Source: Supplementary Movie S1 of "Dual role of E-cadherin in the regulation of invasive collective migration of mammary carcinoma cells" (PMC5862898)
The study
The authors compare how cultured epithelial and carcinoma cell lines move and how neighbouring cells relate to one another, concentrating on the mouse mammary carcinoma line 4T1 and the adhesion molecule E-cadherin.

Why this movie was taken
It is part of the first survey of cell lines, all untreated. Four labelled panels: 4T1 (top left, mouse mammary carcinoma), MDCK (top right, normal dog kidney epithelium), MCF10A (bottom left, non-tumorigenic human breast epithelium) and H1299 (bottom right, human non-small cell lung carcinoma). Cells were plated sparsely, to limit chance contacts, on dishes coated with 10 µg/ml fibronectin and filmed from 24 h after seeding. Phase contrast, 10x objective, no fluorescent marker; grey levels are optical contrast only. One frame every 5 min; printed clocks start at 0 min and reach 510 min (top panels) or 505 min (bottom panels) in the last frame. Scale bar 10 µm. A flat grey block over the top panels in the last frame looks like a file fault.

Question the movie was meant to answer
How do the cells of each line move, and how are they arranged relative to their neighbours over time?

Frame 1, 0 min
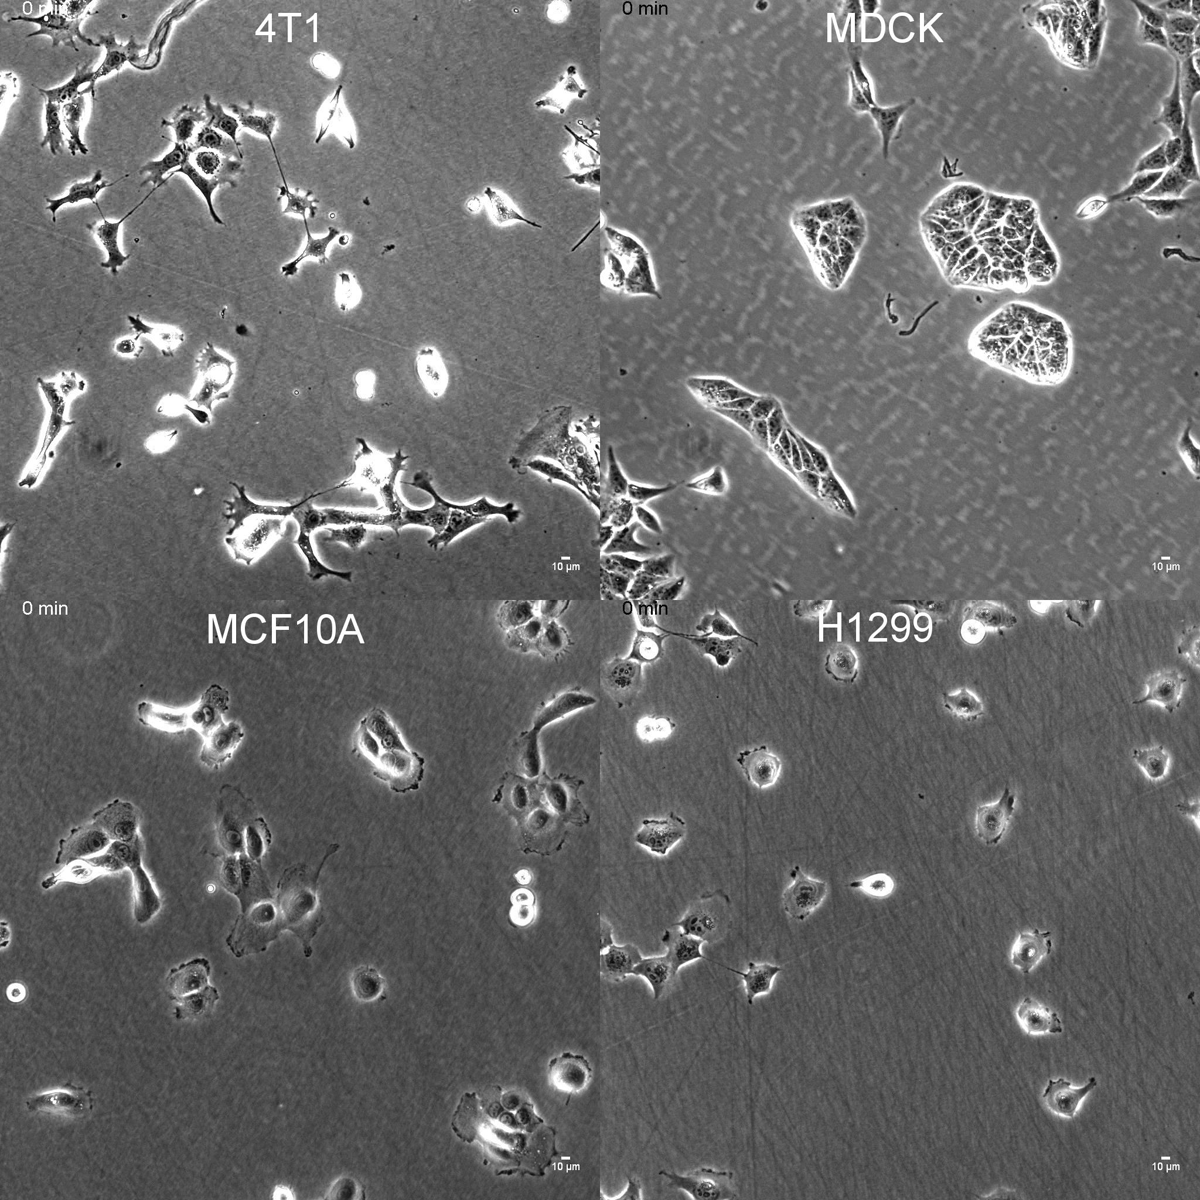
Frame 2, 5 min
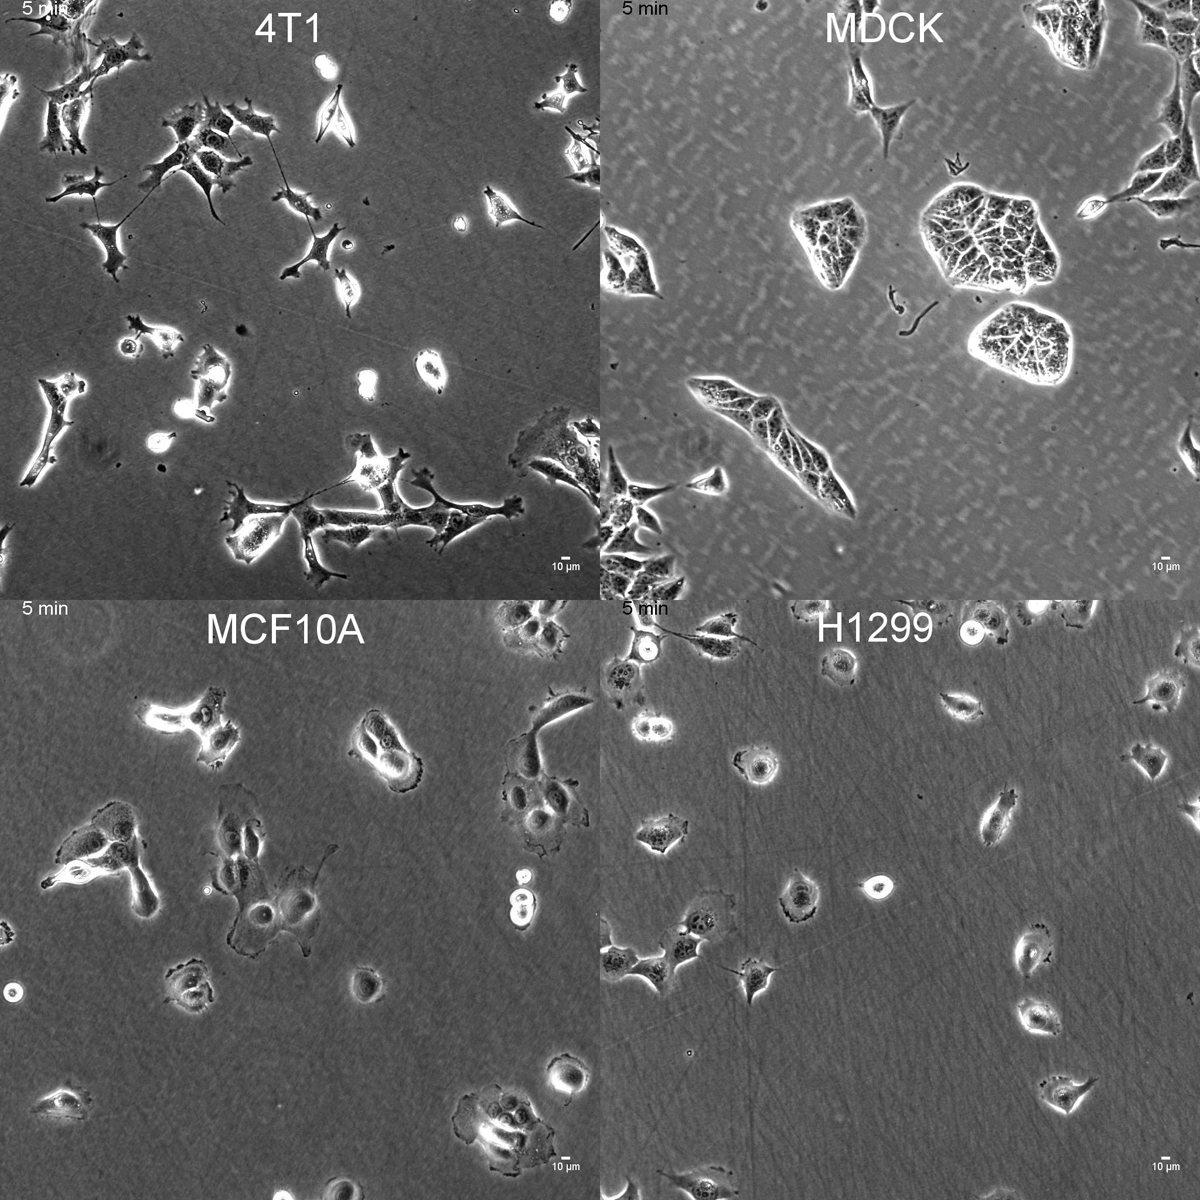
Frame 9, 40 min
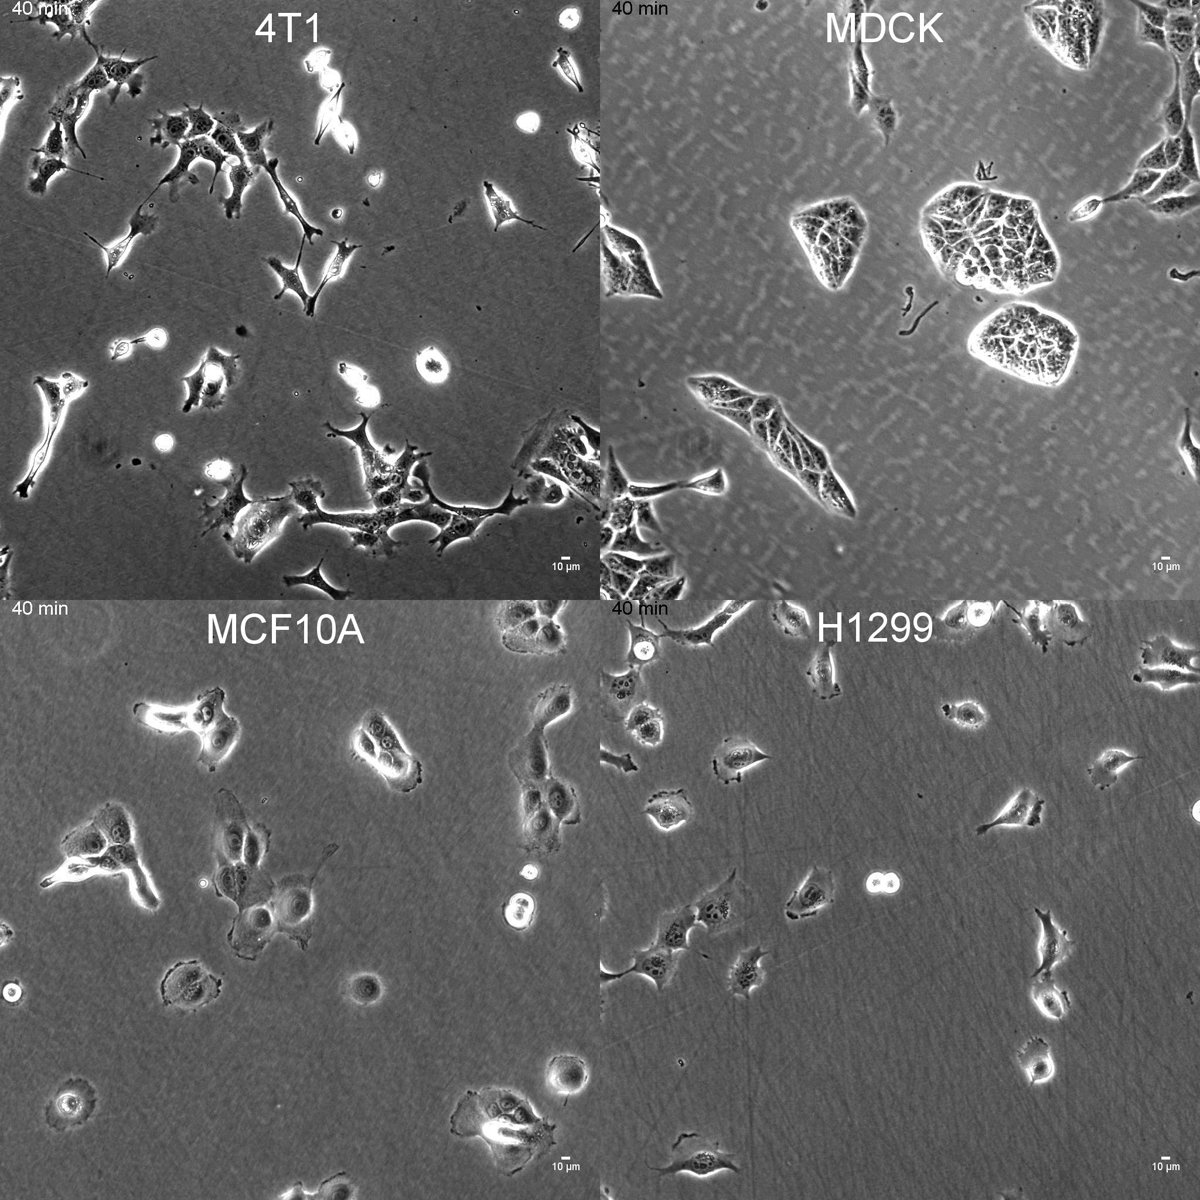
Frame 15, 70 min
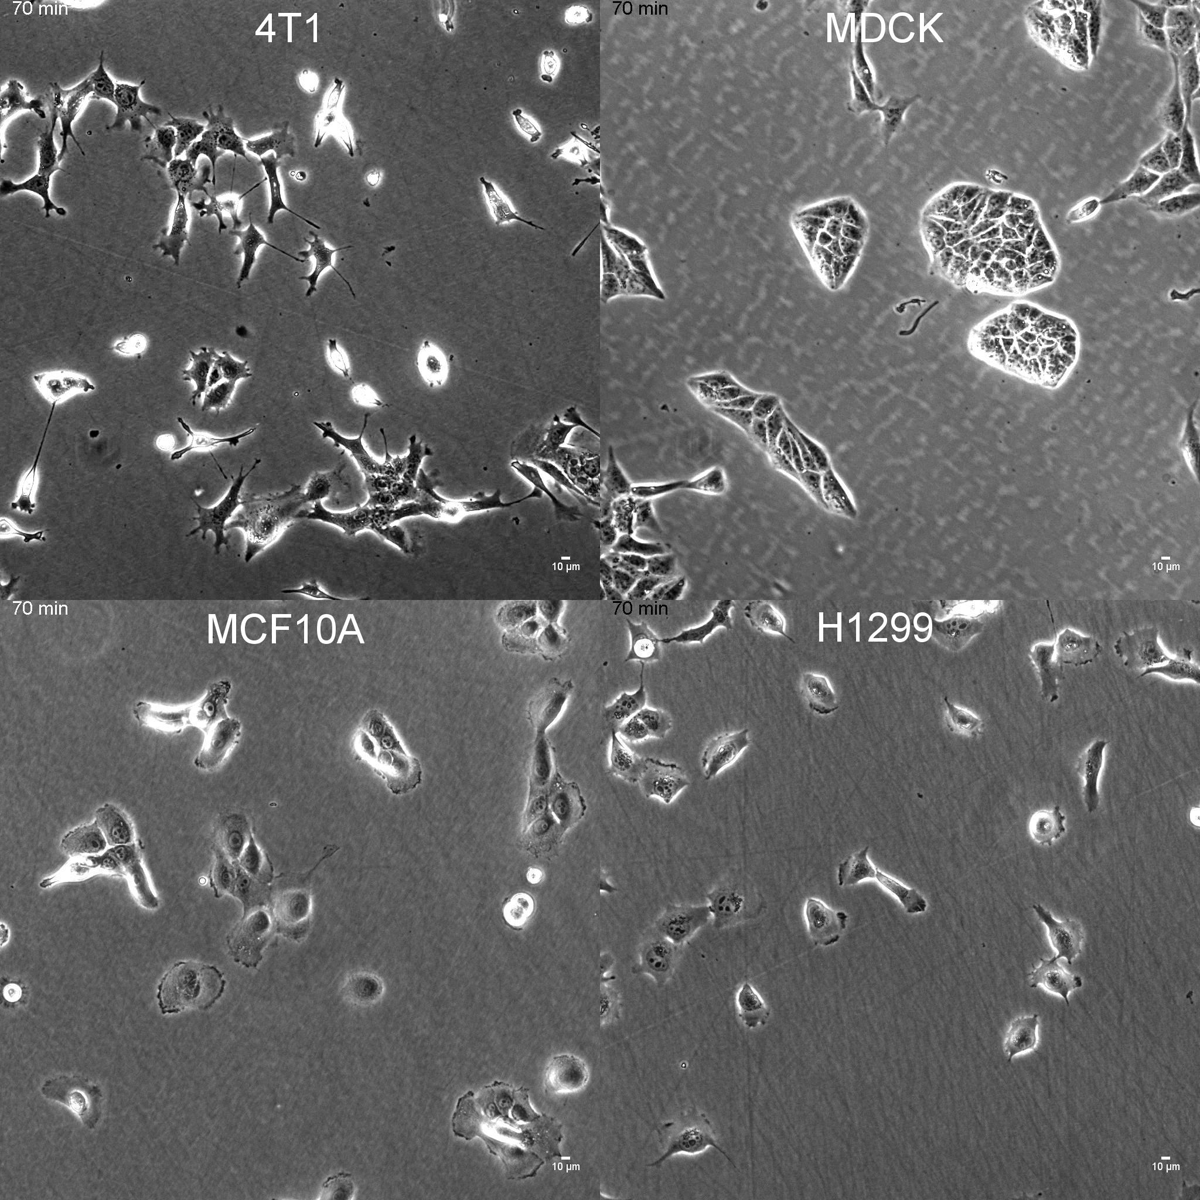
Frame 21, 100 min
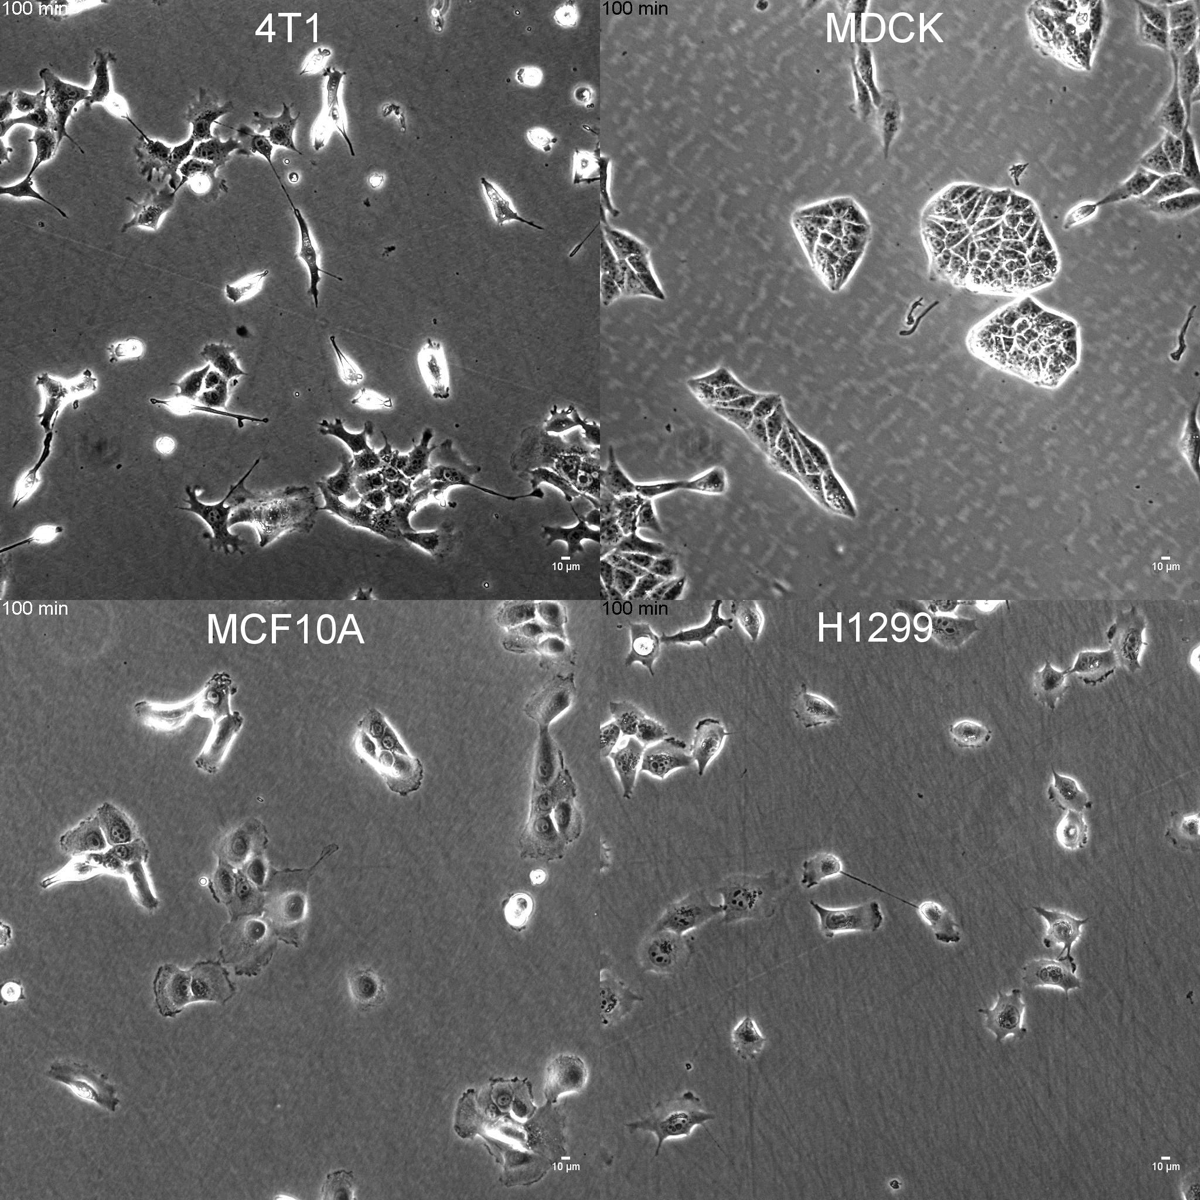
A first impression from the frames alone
Some solitary 4T1 cells hardly travel while linked cells are constantly displaced. The spindle cell on the right keeps nearly the same position and orientation for over eight hours, although its tips change shape, and a rounded loner stays near one place for several hours before any doubtful change of identity. Cells in chains and clusters meanwhile move and swap partners repeatedly. Inference: part of 4T1 motility may depend on contact, with cells pulled by neighbours or polarised by meeting them. These loners could equally be unhealthy or arrested, and other loners do crawl, so the sample is small.

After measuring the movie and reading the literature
Some lone mouse tumour cells barely move
Two lone mouse breast-cancer cells stay put for hours, but one of them breaks up on screen, other lone cells move more, and the paper already reports that single cells travel less than small clusters.

Whether contact sets 4T1 motility is not settled here: no movie follows enough single cells across contact, and none carries a viability marker.

What is seen is narrower. Both cells the first reader named, 2 of 2, sit almost still. The spindle near the right edge moves about 2 um per 30 min and shifts 21 um in eight hours, partly because its body slides along its own shape. The image does not drift. The round loner moves about 3 um per 30 min, stays round after a neighbour touches it, and blebs and breaks into lobes from frame 98, as an apoptotic cell does. So one of the two is a cell on its way to death; the cause is unknown, as is the health of the spindle.

Loners as a class are mixed. Of 20 track segments, 6 move less than 3.5 um per 30 min (about 4 objects) and 8 more than 15 um, at least one of these probably by drifting. One fast loner was checked by eye: it loses a contact, stays compact, then spreads and covers ground, 44 um in 40 min overall. Patches of texture move 4.2 um in singles and 7-10 um in groups, against 1.0-1.6 um in MDCK groups. Per object the gap is not significant (p=0.32), and it is gone without the two named cells (p=0.71), though a modest difference could hide in this sample. In S8 control cells the order is reversed; with E-cadherin depleted there is little difference. Freshly plated S2 cells include loners that hold position for a day.

Contact was followed in few cases. Two of two single cells did not begin to travel, but one later broke up and the other was watched for 25 min. A still object that joined the cluster kept its pace, but already held touching cells. This is weak evidence against contact as a sufficient trigger.

I lean, at about even odds, to differences in health and spreading plus a sorting effect, in which moving cells soon stop being alone. The sorting effect is inference.

The paper already holds the general result: clusters of 2-7 cells travel 3.7-fold faster than single 4T1 cells, plotted in Fig S2. That result goes against my reading and rests on the authors' own tracks. They also report faster migration after E-cadherin knockdown. What is left is whether the deficit reflects contact or which cells stay alone.

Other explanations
1. Contact promotes 4T1 motility. About 30%. For: Fig S2, 1 cell about 13.5 um/h against about 45-60 for 2-7 cells; S1 patch medians; the checked fast loner had just lost a contact. Against: no start of travel after contact in 2 of 2 singles, both weak cases; reversed patch order in shCon; E-cadherin knockdown is reported to raise migration rate, which speaks against E-cadherin contact as driver but not against contact in general.

2. Incomplete spreading or weak adhesion alone. About 15%. For: many slow loners are round. Against: the spindle is spread and still; brightness against speed changes sign between movies (shCon -0.47, S2 +0.36, shEcad +0.21).

3. Mitotic rounding of the round loner. Under 3%: round for most of 8 h, ends in blebbing.

4. Drift, frozen or spliced frames. Under 1%.

5. Measurement: patches slip between cells in clusters; a cluster centroid jumps when cells join. May add to any group excess, including that of Fig S2; inference, not tested.

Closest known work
PMC5862898 (source, opened in passages): nearest. Same line and conditions; already plots single 4T1 cells as slowest. Left over: individual cells, the death of one, and the lack of a same-cell contact test.
PMC11391819 (opened in passages): 4T1 cells constantly break and re-form contacts in 2D; no single-versus-linked speed in what I read.
PMC3422298 (opened in passages): MDCK collisions, contact lifetimes and single-cell speed; no speed before and after contact in what I read.
PMC4361886 (abstract only): model in which collisions produce collective motion.
PMC2927909 (abstract only): review of contact inhibition of locomotion.

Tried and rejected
Whole-pixel matching at 5 min was too coarse; replaced by sub-pixel 30-min chains. Two large jobs returned nothing and were rerun smaller. Patches as independent units made singles look slower; one value per object removed significance. Using the joining object as a lone-cell contact test was rejected because it already held touching cells. Counting the 45 um/30 min round body as crawling was rejected: probably drift. Brightness as a sign of slow cells failed. Limits: connected area is only a proxy for cell number, thin tethers can be missed, halos can merge; nuclear match scores fall to 0.65.

